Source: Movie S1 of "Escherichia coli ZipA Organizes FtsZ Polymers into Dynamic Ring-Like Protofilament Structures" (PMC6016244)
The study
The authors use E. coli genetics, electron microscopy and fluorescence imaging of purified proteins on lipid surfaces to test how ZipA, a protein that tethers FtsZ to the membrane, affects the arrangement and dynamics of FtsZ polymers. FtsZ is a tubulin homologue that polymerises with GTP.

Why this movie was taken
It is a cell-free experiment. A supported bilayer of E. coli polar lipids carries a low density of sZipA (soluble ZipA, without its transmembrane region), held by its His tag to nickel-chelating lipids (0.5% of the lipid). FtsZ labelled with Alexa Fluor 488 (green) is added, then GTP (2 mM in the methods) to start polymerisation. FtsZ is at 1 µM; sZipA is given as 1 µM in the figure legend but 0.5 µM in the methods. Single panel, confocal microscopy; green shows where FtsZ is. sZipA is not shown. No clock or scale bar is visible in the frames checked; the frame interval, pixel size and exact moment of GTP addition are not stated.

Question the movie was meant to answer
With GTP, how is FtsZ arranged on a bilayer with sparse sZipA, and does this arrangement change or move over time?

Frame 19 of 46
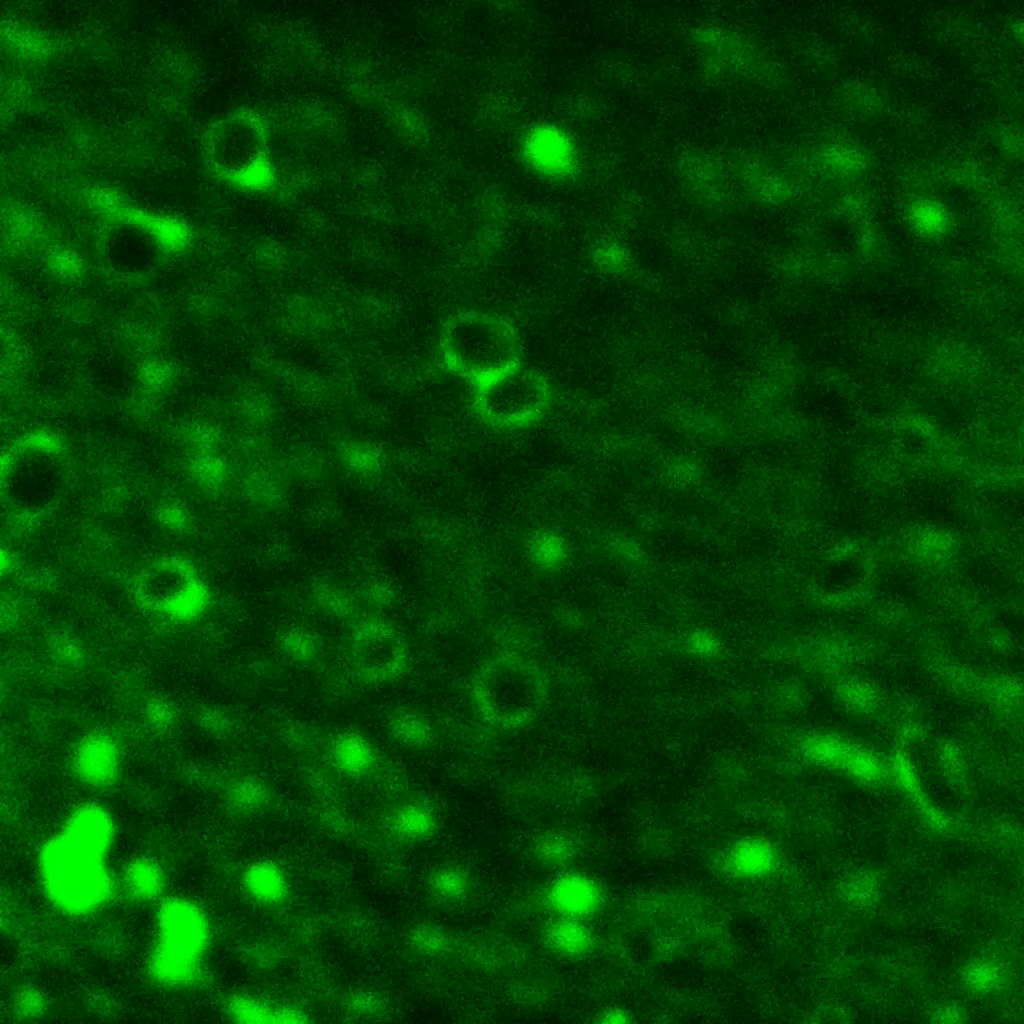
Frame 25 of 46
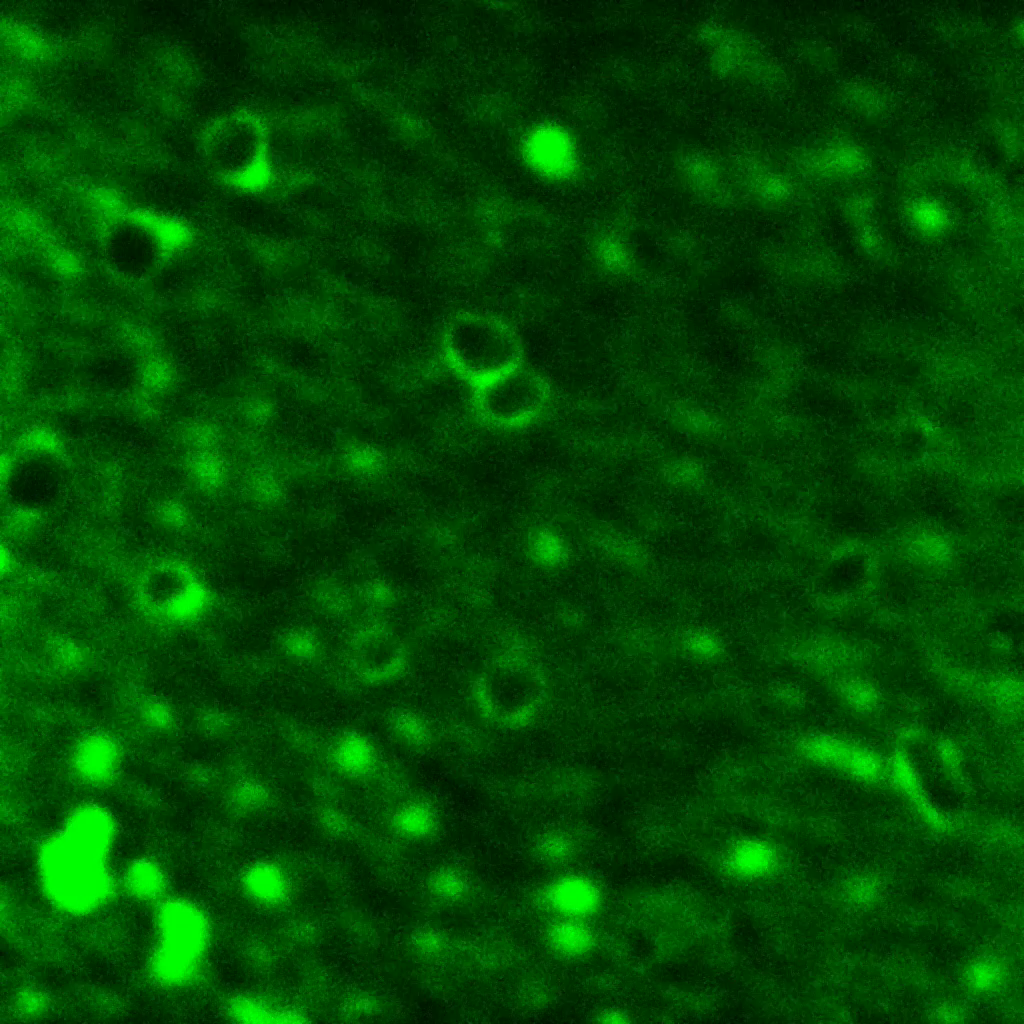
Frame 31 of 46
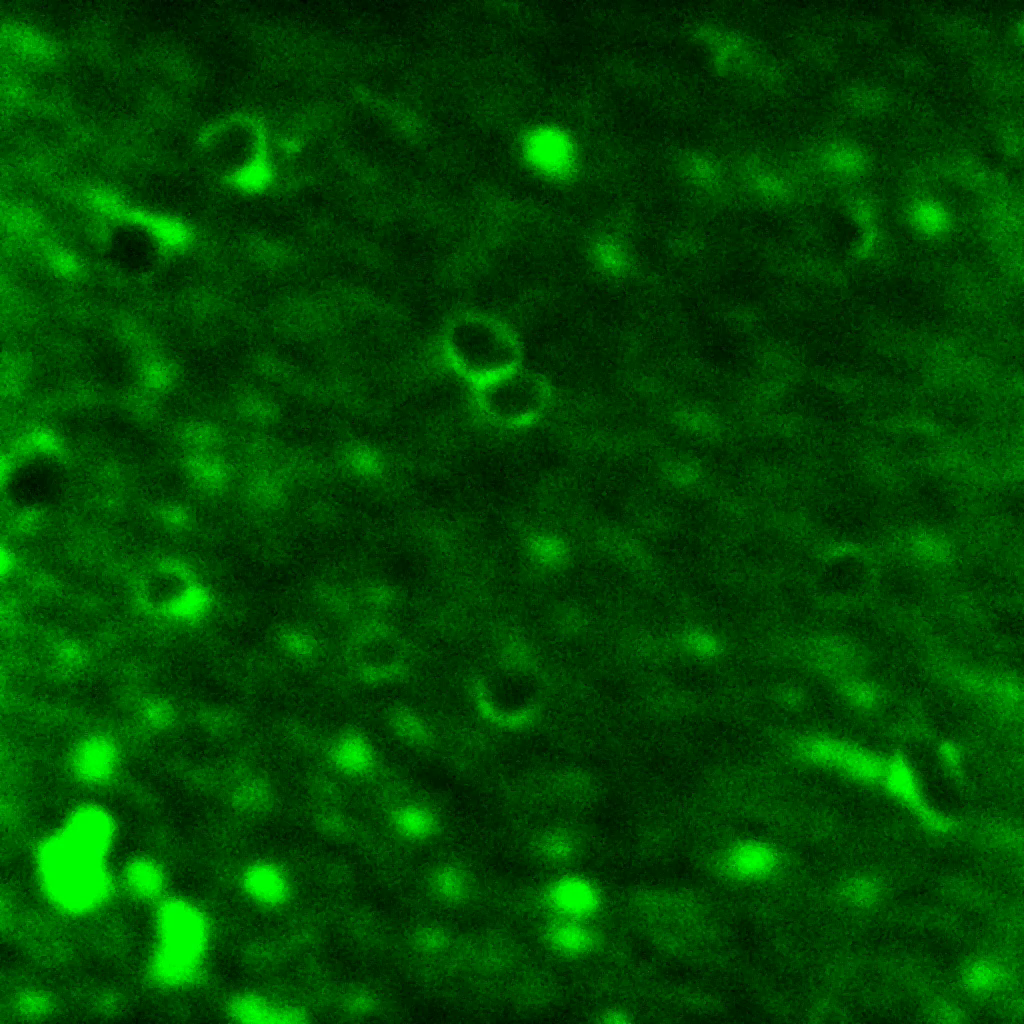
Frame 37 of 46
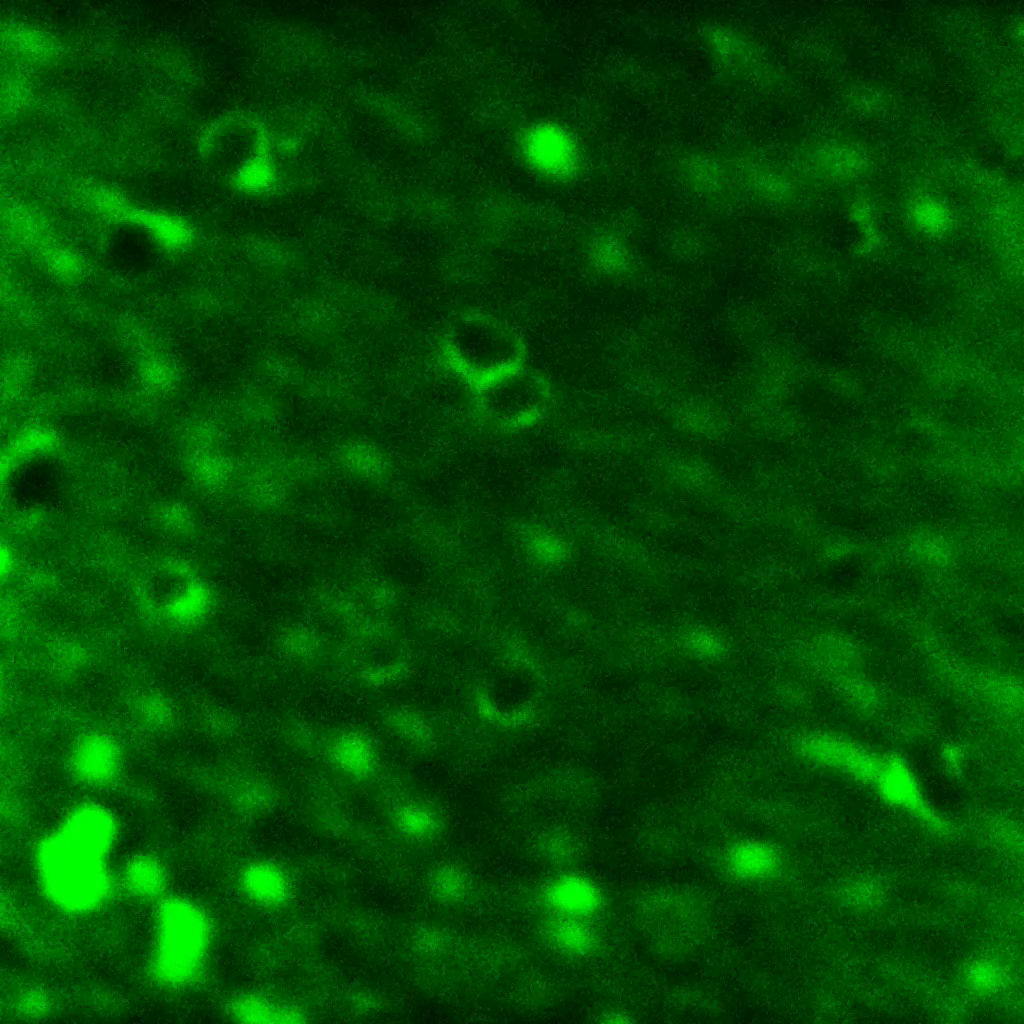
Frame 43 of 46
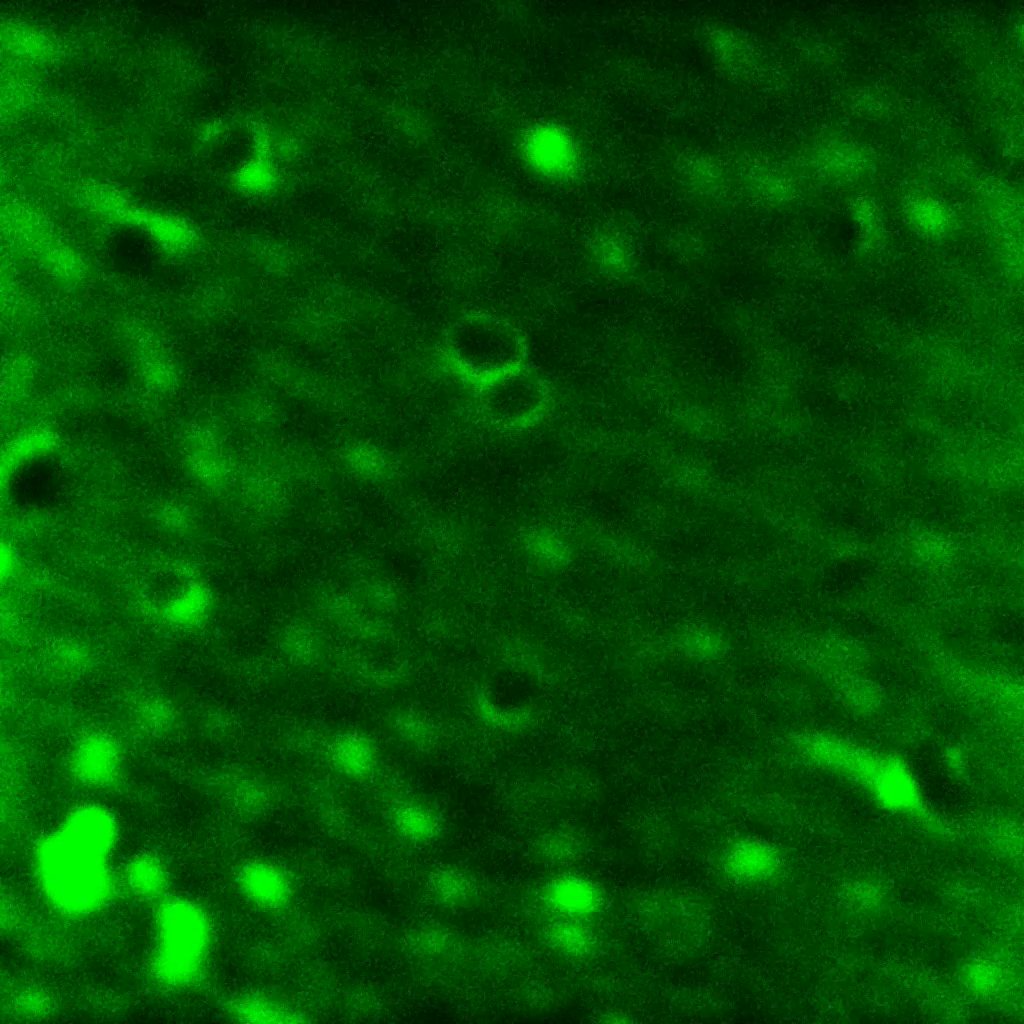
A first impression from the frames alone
FtsZ-excluding cores outlast the rims and stay dark as the surrounding layer brightens. Seen: these cores stay dark while the surrounding FtsZ layer roughly doubles, and several persist after much of the rim has gone. Inference: they are footprints of attached vesicles or gaps in the bilayer, and FtsZ first marked their edge. A polymer ring that only cleared its own centre should let the centre refill once the rim is lost. The rims could then be a membrane-edge or vesicle-wall effect rather than self-organised FtsZ rings.

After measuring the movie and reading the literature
Some FtsZ ring centres stay dark as surroundings brighten
In one cell-free movie of the bacterial division protein FtsZ, the centres of most measured rings gained less signal than the film around them, even where the ring itself had faded; whether a vesicle, a membrane gap or the FtsZ ring keeps the protein out was not tested.

No lipid dye, sZipA channel or z-stack was recorded for this field, so the cause of the dark centres cannot be tested, and the effect does not repeat in the only other movie. What follows is one movie and 13 rings.

After GTP the FtsZ film around the rings roughly doubles in brightness. At the four named places the centre changes only 0.90-1.15 fold while the nearby film rises 1.8-2.7 fold; all four fall below the 1st percentile of 400 non-ring sites. Over all 13 rings, 12 centres gain less, relative to their film, than 95% of non-ring sites. The stricter question, whether they end distinctly dark, is met by 6 of 13. A blind search returns five ring centres as its five strongest dark blobs, yet 11 of the 16 darkest points lie elsewhere, so darkness alone is not special. Drift and gain do not explain it. Blur can explain the smaller rings.

The first reader argued that a centre guarded only by its rim should refill when the rim goes. In six rings at least half the circumference lost most of its contrast over the film. All six centres still gained little, and four ended distinctly dark; across rings, rim loss did not predict refilling (rho -0.44, p 0.13). That favours the reader. Against it, only one of the four named rings is among the six, and absolute rim brightness persists in 9 of 12 rings, so FtsZ may still stand at the edge.

I infer, at about 55%, a pre-existing surface feature behind some larger centres: an attached vesicle or a bilayer gap. Vesicles co-adsorbed on E. coli-lipid bilayers are documented (PMC4676697), though this protocol washed unfused vesicles away. The main rival, about 30%, is a self-organised ring with an empty lumen: the paper's electron micrographs show such lumens, and about 1 um rings are known for membrane-targeted FtsZ (PMC5979038). The rotation test shows a slight clockwise bias that depends on detrending, vanishes in either half of the movie, and cannot see slow rotation. It decides nothing.

In Movie S2 the film brightens little and is full of holes; one of seven centres falls below the random range.

The source reports empty lumens by EM and clockwise vortices for this movie, but no time course of centre against film in the passages and figures opened. What remains new is that time course. It is a caution about which rings here are self-organised, not a demonstrated FtsZ behaviour.

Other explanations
1. Self-organised FtsZ ring with a lumen that stays empty (about 30%). For: the source's EM shows filament-free lumens of 190 nm in 400 nm GTP swirls; FtsZ-YFP-mts makes rings of ~1 um (PMC5979038); absolute rim brightness is kept in 9 of 12. Rotation test on 13 rings: mean clockwise bias -0.08, -0.10 or -0.14 with p 0.09, 0.045 or 0.004 depending on detrending; not significant in either half (p 0.7, 0.3) or in slow or fast bands (p 0.17 each). Implanted 4% modulation at 8.6 deg/frame gives -0.35; implants at 4 deg/frame are invisible to the test. So rotation is neither shown nor excluded. Against: 6 of 6 rings with rim contrast lost over half their circumference still show low core uptake.

2. Blur, focus or display (about 5% for the large cores; a sufficient explanation for small ones such as 915, mid2 and 163). Against for large cores: null sites, near-zero uptake, no drift, no simple gain change.

3. Continuous bilayer without sZipA or NTA lipid (about 5%). Untestable here.

4. Local depletion by neighbouring bright aggregates, or another cause (about 5%). Upper left and strand cores touch growing bright material; below centre and R2 do not and still gain little (0.13 and 0.20 of the layer gain).

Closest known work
NEAREST, opened: PMC6016244 (source). Same system; EM already reports empty lumens. What is left as new is only the time course: core uptake lags the film in 12 of 13 rings of one movie, also where rim contrast is lost.
PMC4676697 (passages opened): E. coli-lipid bilayers may carry co-adsorbed vesicles; supports the explanation, no FtsZ or ring imaging.
PMC5979038 (passages opened): hollow-looking dynamic FtsZ-YFP-mts rings ~1 um on E. coli-lipid SLBs, set by surface density; no persistent core in the passages read.
PMC5521307 (passages opened): unruptured vesicles as SLB defects; other lipids, no FtsZ.
PMC9097520 (passages opened): gaps and pores in fused membranes; no FtsZ.
PMC7527988 (passages opened): FtsZ rings on SLBs and FtsZ bundles at liposome-liposome interfaces; not bilayer defects.
PMC5651908 (passages opened): FtsZ on ZipA beads can exceed a monolayer, so a film may thicken at fixed ZipA.
PMC9262947 (passages opened): Min and FtsA-FtsZ on SLBs; nothing on FtsZ-free cores in the passages read.

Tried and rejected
- Drift, clipping, simple gain change: rejected.
- My earlier reading that rims are merely swamped: withdrawn as a firm claim. Absolute brightness holds in 9 of 12, but excess over the layer falls strongly over at least half the rim in 6 of 13; the pixels cannot separate swamping from loss.
- Lagged angular correlation for rotation: failed its implanted control, discarded. Spectral asymmetry: passes controls at 8.6-15 deg/frame, not at 4; result depends on detrending. Left open.
- Core area at half threshold: biased by the rising threshold, not used.
- Absolute size: no pixel size. If rim FWHM (about 12-14 px) is at least 0.2 um, diameters of 40-68 px are at least about 0.6-1 um, larger than EM swirls; conditional.
- Movie S2: does not repeat, uninformative.

